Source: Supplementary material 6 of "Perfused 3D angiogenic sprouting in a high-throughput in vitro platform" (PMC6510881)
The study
The authors grow perfused microvessels of human endothelial cells (HUVEC-VeraVec) against a collagen-1 gel in a three-lane microfluidic plate, and apply a gradient of angiogenic factors (VEGF, PMA and S1P; the methods also list bFGF) from the opposite channel to study sprouting.

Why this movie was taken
To visualise the lumens and permeability of the sprouts. 150 kDa TRITC-dextran (0.5 mg/mL in medium) was added to the inlet of the main vessel and imaged with a 10x objective. Colour is pseudo-coloured dextran fluorescence: dark is low, yellow is high; cells are not labelled. Four panels: left column "Before connection" (apparently day 4 of stimulation), right column "After connection" (apparently day 9), meaning connection of sprouts to the other perfusion channel. The two rows are unlabelled, probably replicates. In each panel the main vessel is at the top, the gel in the middle, the other (basal) perfusion channel at the bottom. Ten frames, 1 min apart, clock 0 to 9 min, starting directly after dextran addition. No scale bar.

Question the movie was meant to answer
Where does the dextran go over time, and does this differ between the two stages?

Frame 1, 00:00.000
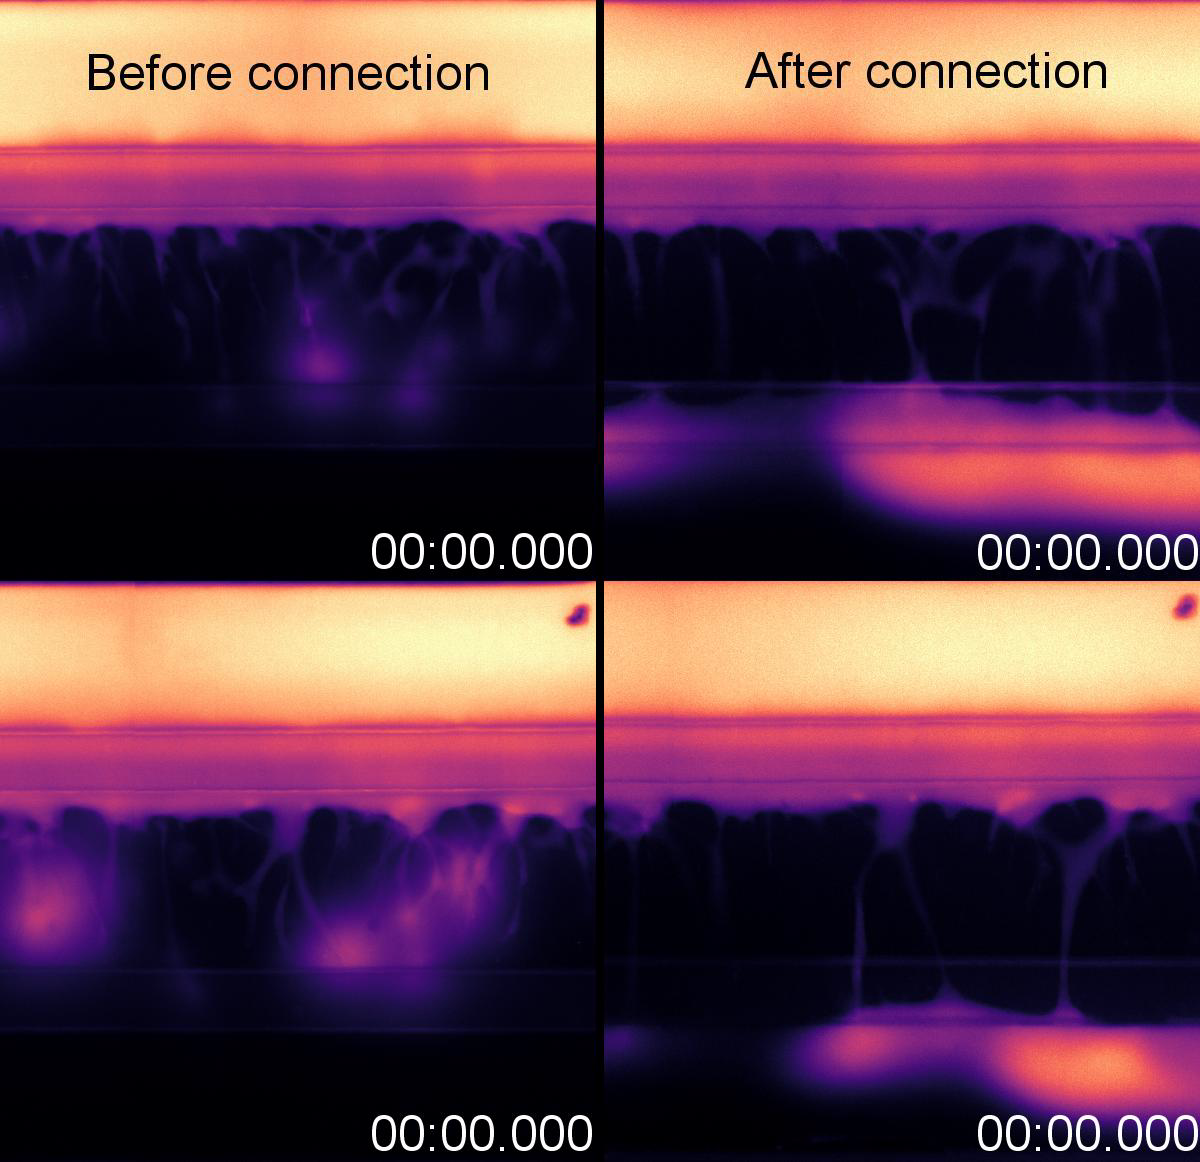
Endothelial cells line the main vessel as a tube against cell-free collagen. Drawn by the angiogenic gradient from the opposite channel, they have invaded the gel as branching sprouts. A sprout can carry fluid only once its cells have opened a lumen continuous with the parent vessel, and in other endothelia intact cell junctions hold back a molecule as large as 150 kDa dextran. The cells are unlabelled, so the tracer reveals only perfusable lumens and leaks; solid tips would be invisible.

The dextran already fills the main vessel and outlines thin, branched sprouts at both stages, so many lumens are open. Before connection, diffuse clouds surround the distal parts of some sprouts, more strongly in the lower replicate, while the basal channel stays dark. Tracer is therefore escaping into the collagen, probably through immature tips or unsealed junctions.

After connection, several sprouts span the gel, and tracer already lies in the basal channel, in places directly beyond their ends, while the collagen between them stays dark. These sprouts apparently act as conduits with retentive walls. Such early arrival probably reflects pressure-driven flow rather than diffusion through gel. The coming minutes will test whether the clouds spread and the walls keep holding.

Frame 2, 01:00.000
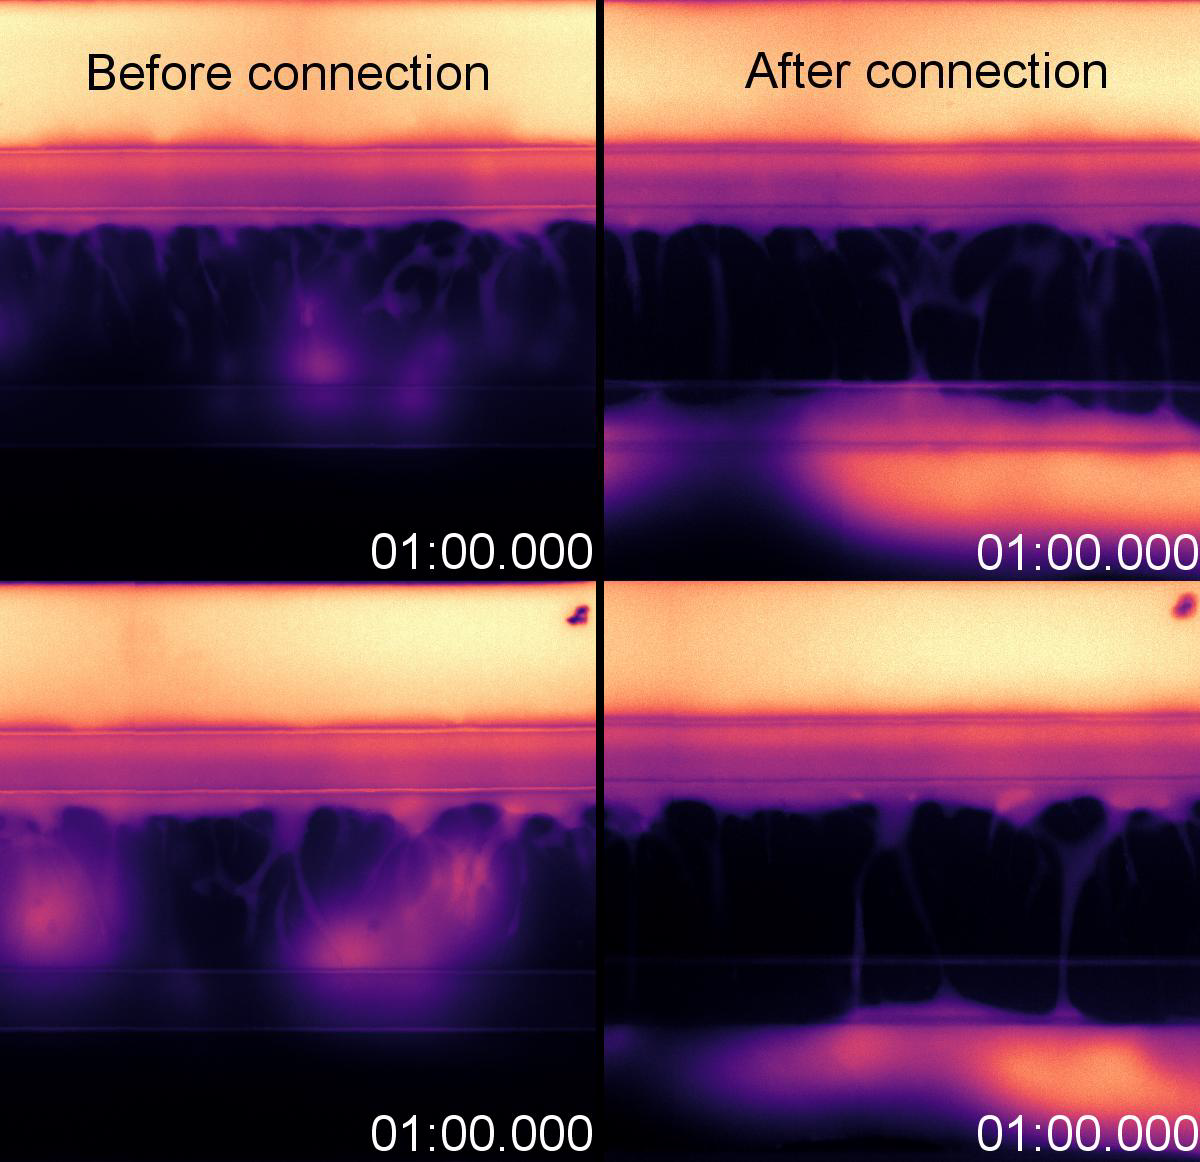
The connected sprouts keep delivering dextran into the basal channel. In the upper replicate the tracer pool advances along and across the channel. In the lower one, tracer spreads sideways from the outlets and fills much of the gap between two patches, while the brightest patch stays near the widest spanning sprout. That persistence suggests continuing supply, with flow and diffusion then dispersing it. The sprout lumens look unchanged and the surrounding collagen stays dark, so over this minute their endothelial walls retain the tracer well. Their dimness relative to the main vessel probably reflects their thinness, not diluted contents.

Before connection, dextran has no open exit and keeps entering the matrix in both replicates. In the lower one the clouds broaden, begin to merge and blur the sprout outlines within them. The upper clouds were smaller to begin with, but they brighten and the area of collagen with clear haze roughly doubles. Spread centred on the same distal sites supports local leaks, but cannot separate open tips from loose junctions. The basal channel remains dark.

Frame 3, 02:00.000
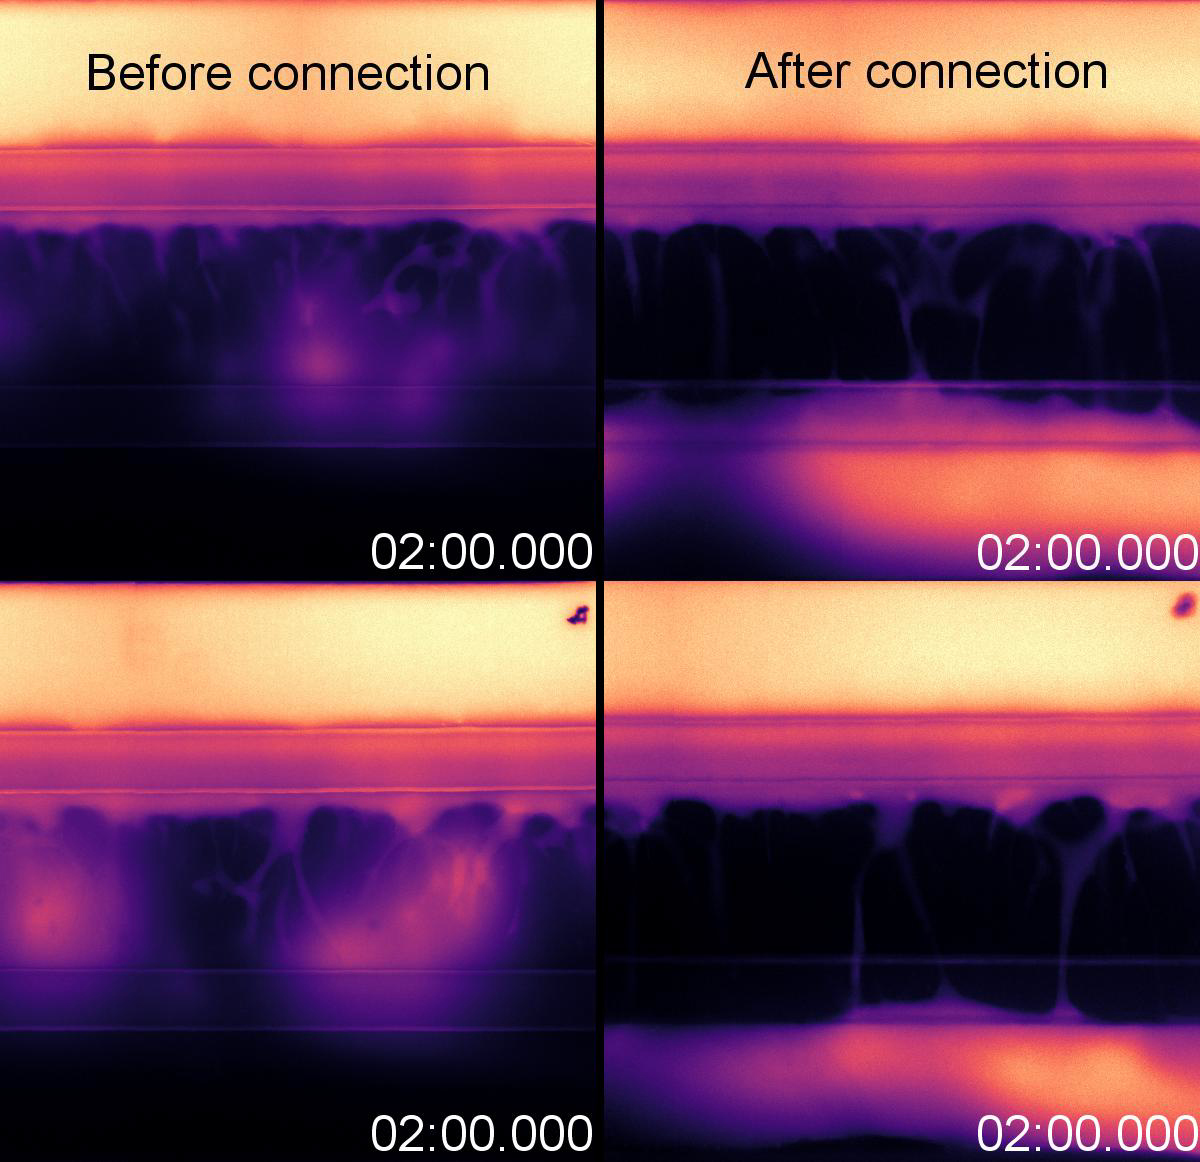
Unconnected sprouts continue to lose dextran into the collagen. In the upper replicate, the haze now reaches between neighbouring sprouts and lowers their contrast. In the lower one, the clouds widen toward the basal side of the gel while their centres stay bright. Spreading without an obvious loss at the centre suggests that leakage is still resupplying the tracer, with diffusion and perhaps slow interstitial flow carrying it outward. Leakiness varies between sprouts: the branched sprout between the two large lower clouds is filled, yet the collagen beside it remains comparatively dark, so an open lumen need not leak strongly. The basal channel is still almost dark.

Connected sprouts keep their tracer inside, and the surrounding collagen remains dark. Beyond their outlets, the upper pool extends along and across the basal channel, while the lower patches merge further. This difference fits an open exit relieving pressure at the distal ends, tighter junctions, or both; age is a confounder, since the connected sprouts are apparently five days older.

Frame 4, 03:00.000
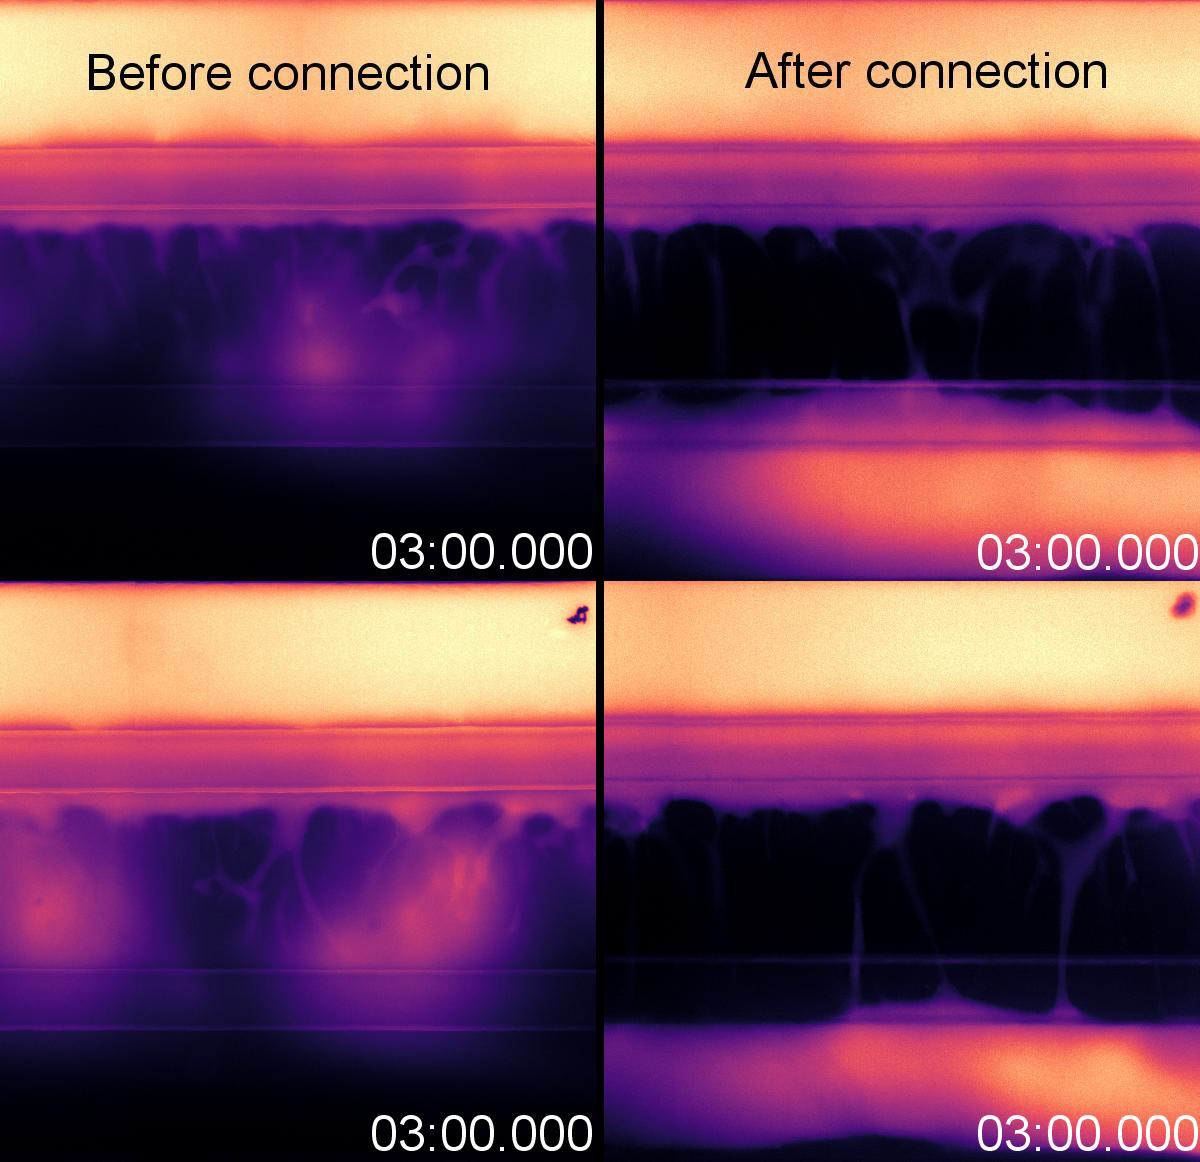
The connected sprouts continue to convey dextran into the basal channel. In the upper replicate, the pool's front spreads along the channel by a sizeable fraction of the gel's width in one minute, farther than in the minute before. Diffusion from a fixed source should slow with distance, so flow within the channel, or merging with the second pool at the far end, probably helps. In the lower replicate, tracer evens out between the outlets, while the strongest signal remains near the widest sprout. The collagen between the spanning sprouts stays dark, so the widening pool reflects transport through open lumens. A first trace of haze appears beside the outermost sprout at the lower replicate's field edge, on the parent-vessel side, which suggests a local leak there or just beyond view.

Unconnected sprouts still leak around the same distal sites. The upper cloud widens, and the lower clouds extend toward the basal channel, whose gel-facing edge now shows a faint glow. One focus in the lower replicate, at the end of a long sprout arm, dims slightly while its neighbours brighten, so its leak is probably weakening. Collagen beside the filled, branched sprout is slightly hazier, probably through spread from the neighbouring clouds, although slow leakage through its own wall could contribute.

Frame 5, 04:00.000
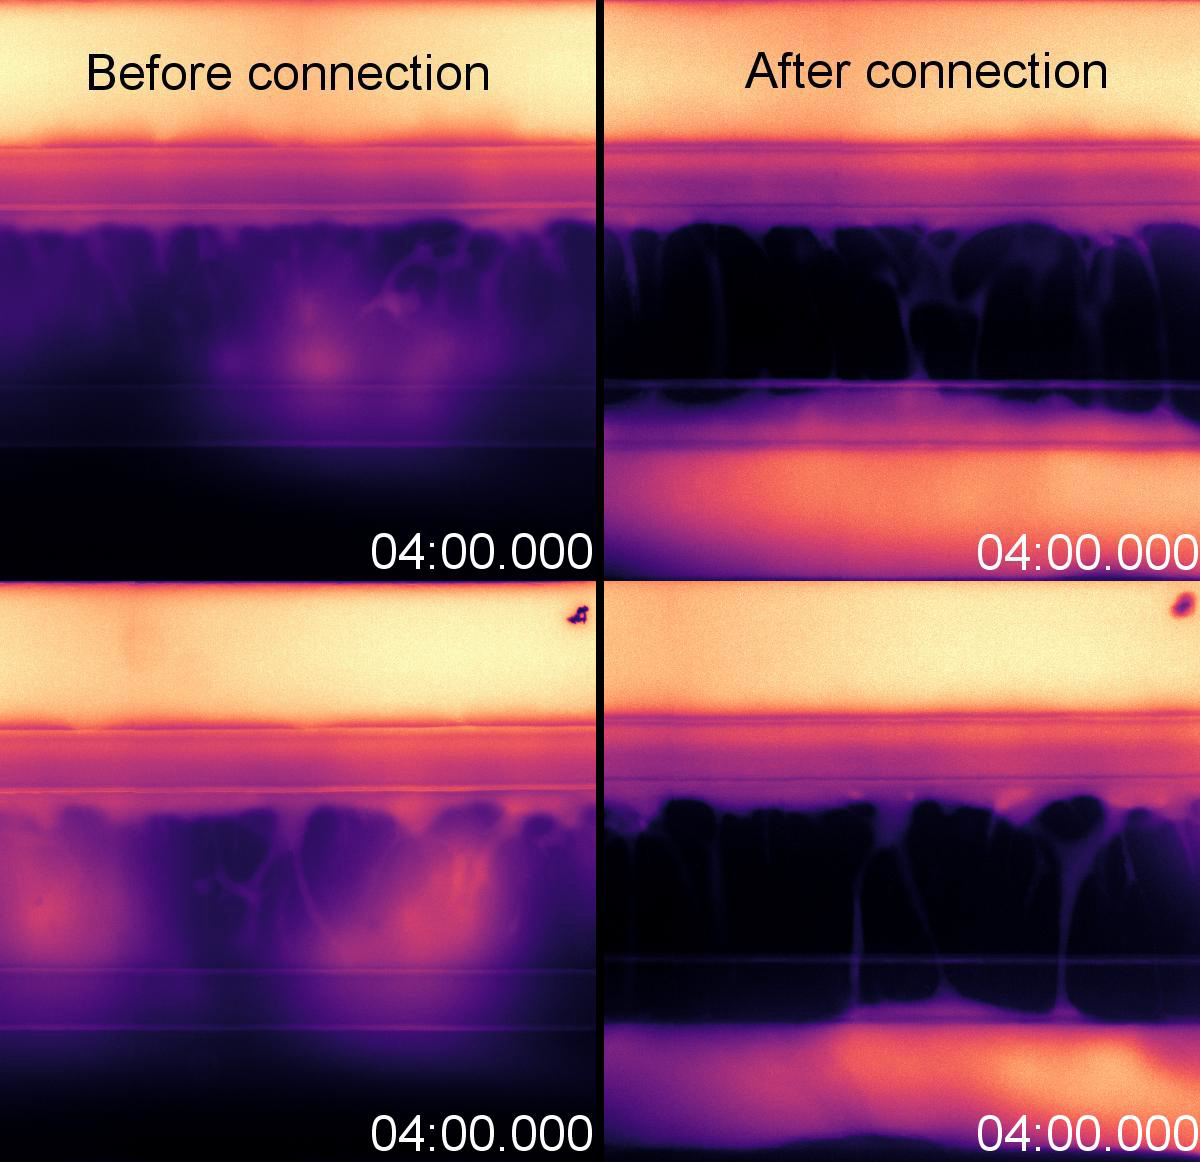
The connected sprouts' output now reaches almost the whole visible length of the upper replicate's basal channel, and only the far corner stays dim. The pool still rises toward one end of the field, so sprouts beyond the view may feed it too, and its spread alone cannot give the flow through any one sprout. In the lower replicate, the basal signal rises along the whole channel, proportionally most at its dim end, while the maximum stays near the widest sprout. Delivery therefore still exceeds clearance, and the channel is only partly mixed.

The collagen between the central sprouts is still dark, so those walls hold the tracer. Haze grows at the lower replicate's field edge, and fainter haze begins near the parent vessel at both edges of the upper one, so retention is not equal everywhere.

Unconnected sprouts keep loading the matrix. The upper cloud brightens at its centre and widens as steadily as before. In the lower replicate most of the clouds brighten, but the focus at the end of the long sprout arm keeps fading, so individual leaks appear to vary over minutes. A faint glow extends past the gel's basal edge in both replicates, so a little dextran is probably crossing by this slower route, though out-of-focus light could contribute.

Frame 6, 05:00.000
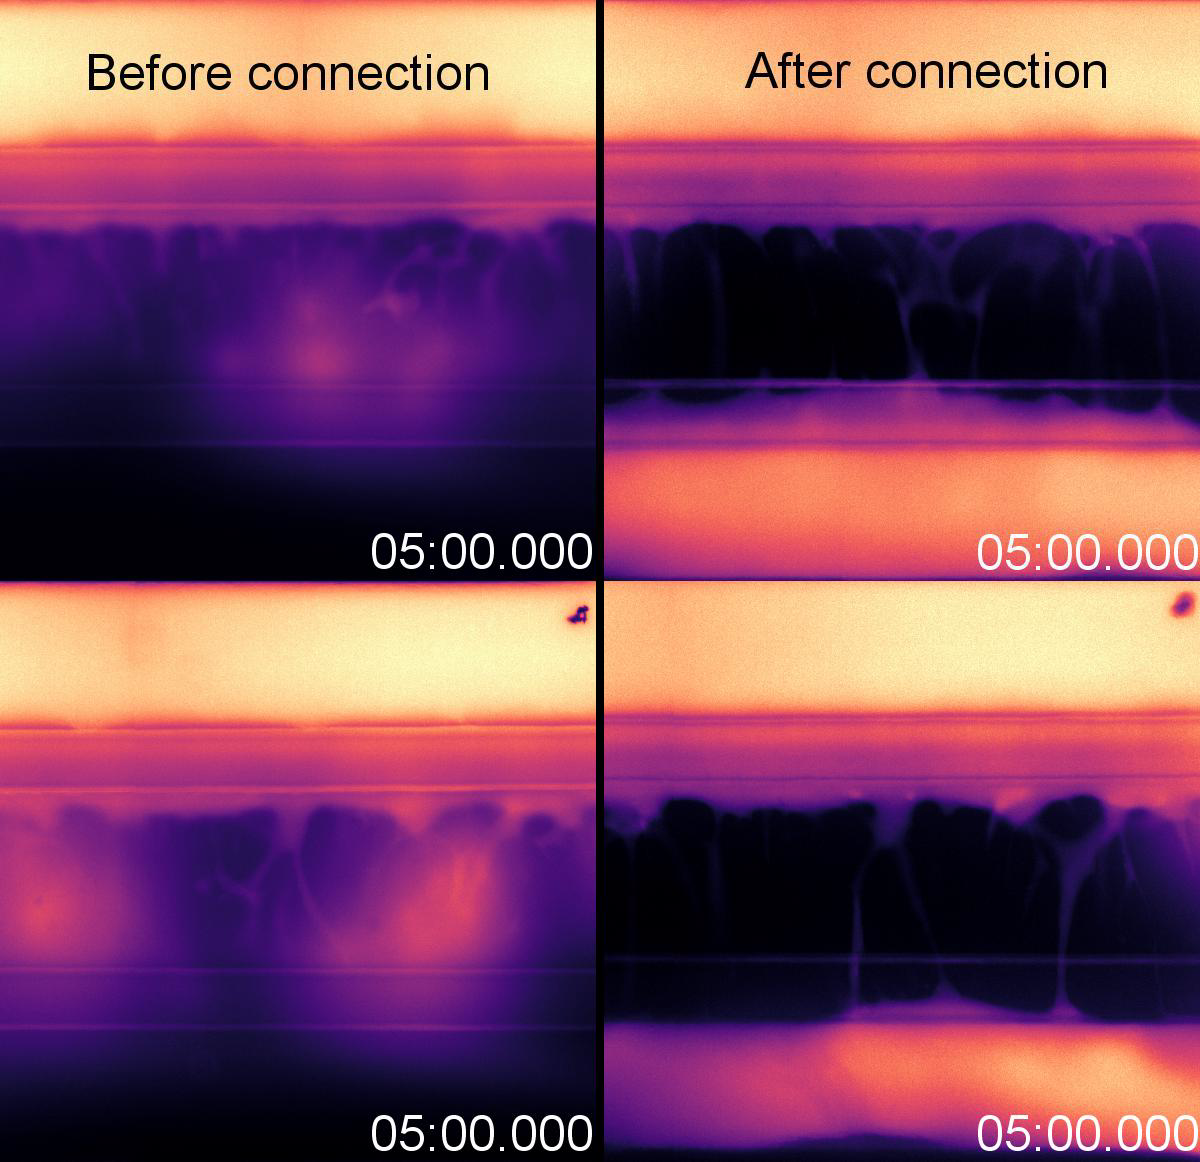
The connected sprouts have now supplied enough dextran to load the upper replicate's basal channel almost evenly: the formerly dim end largely fills within this minute, probably helped by flow along the channel. The lower replicate's channel keeps brightening more slowly and remains uneven.

The tracer-filled basal channel borders central collagen that remains sharply dark, although the unconnected stage shows that dextran can spread through this matrix. Endothelial cells probably cover this face: in the study's companion brightfield series, cells emerge from the crossing sprouts and carpet the basal channel. Here the cells are unlabelled, so short exposure or opposing interstitial flow could also explain the boundary. Retention is incomplete elsewhere. Haze beside the outermost sprout at the lower replicate's field edge spreads, and fainter haze grows at both edges of the upper one. It is strongest near the parent vessel, so it probably escapes from outer sprouts, the parent wall or sources just beyond view.

Unconnected sprouts still feed their clouds. The upper centre and most of the lower clouds brighten and their margins creep basally, so escape still outpaces dispersal, although the focus at the end of the long lower sprout arm fades again. A weak but growing glow enters their basal channels.

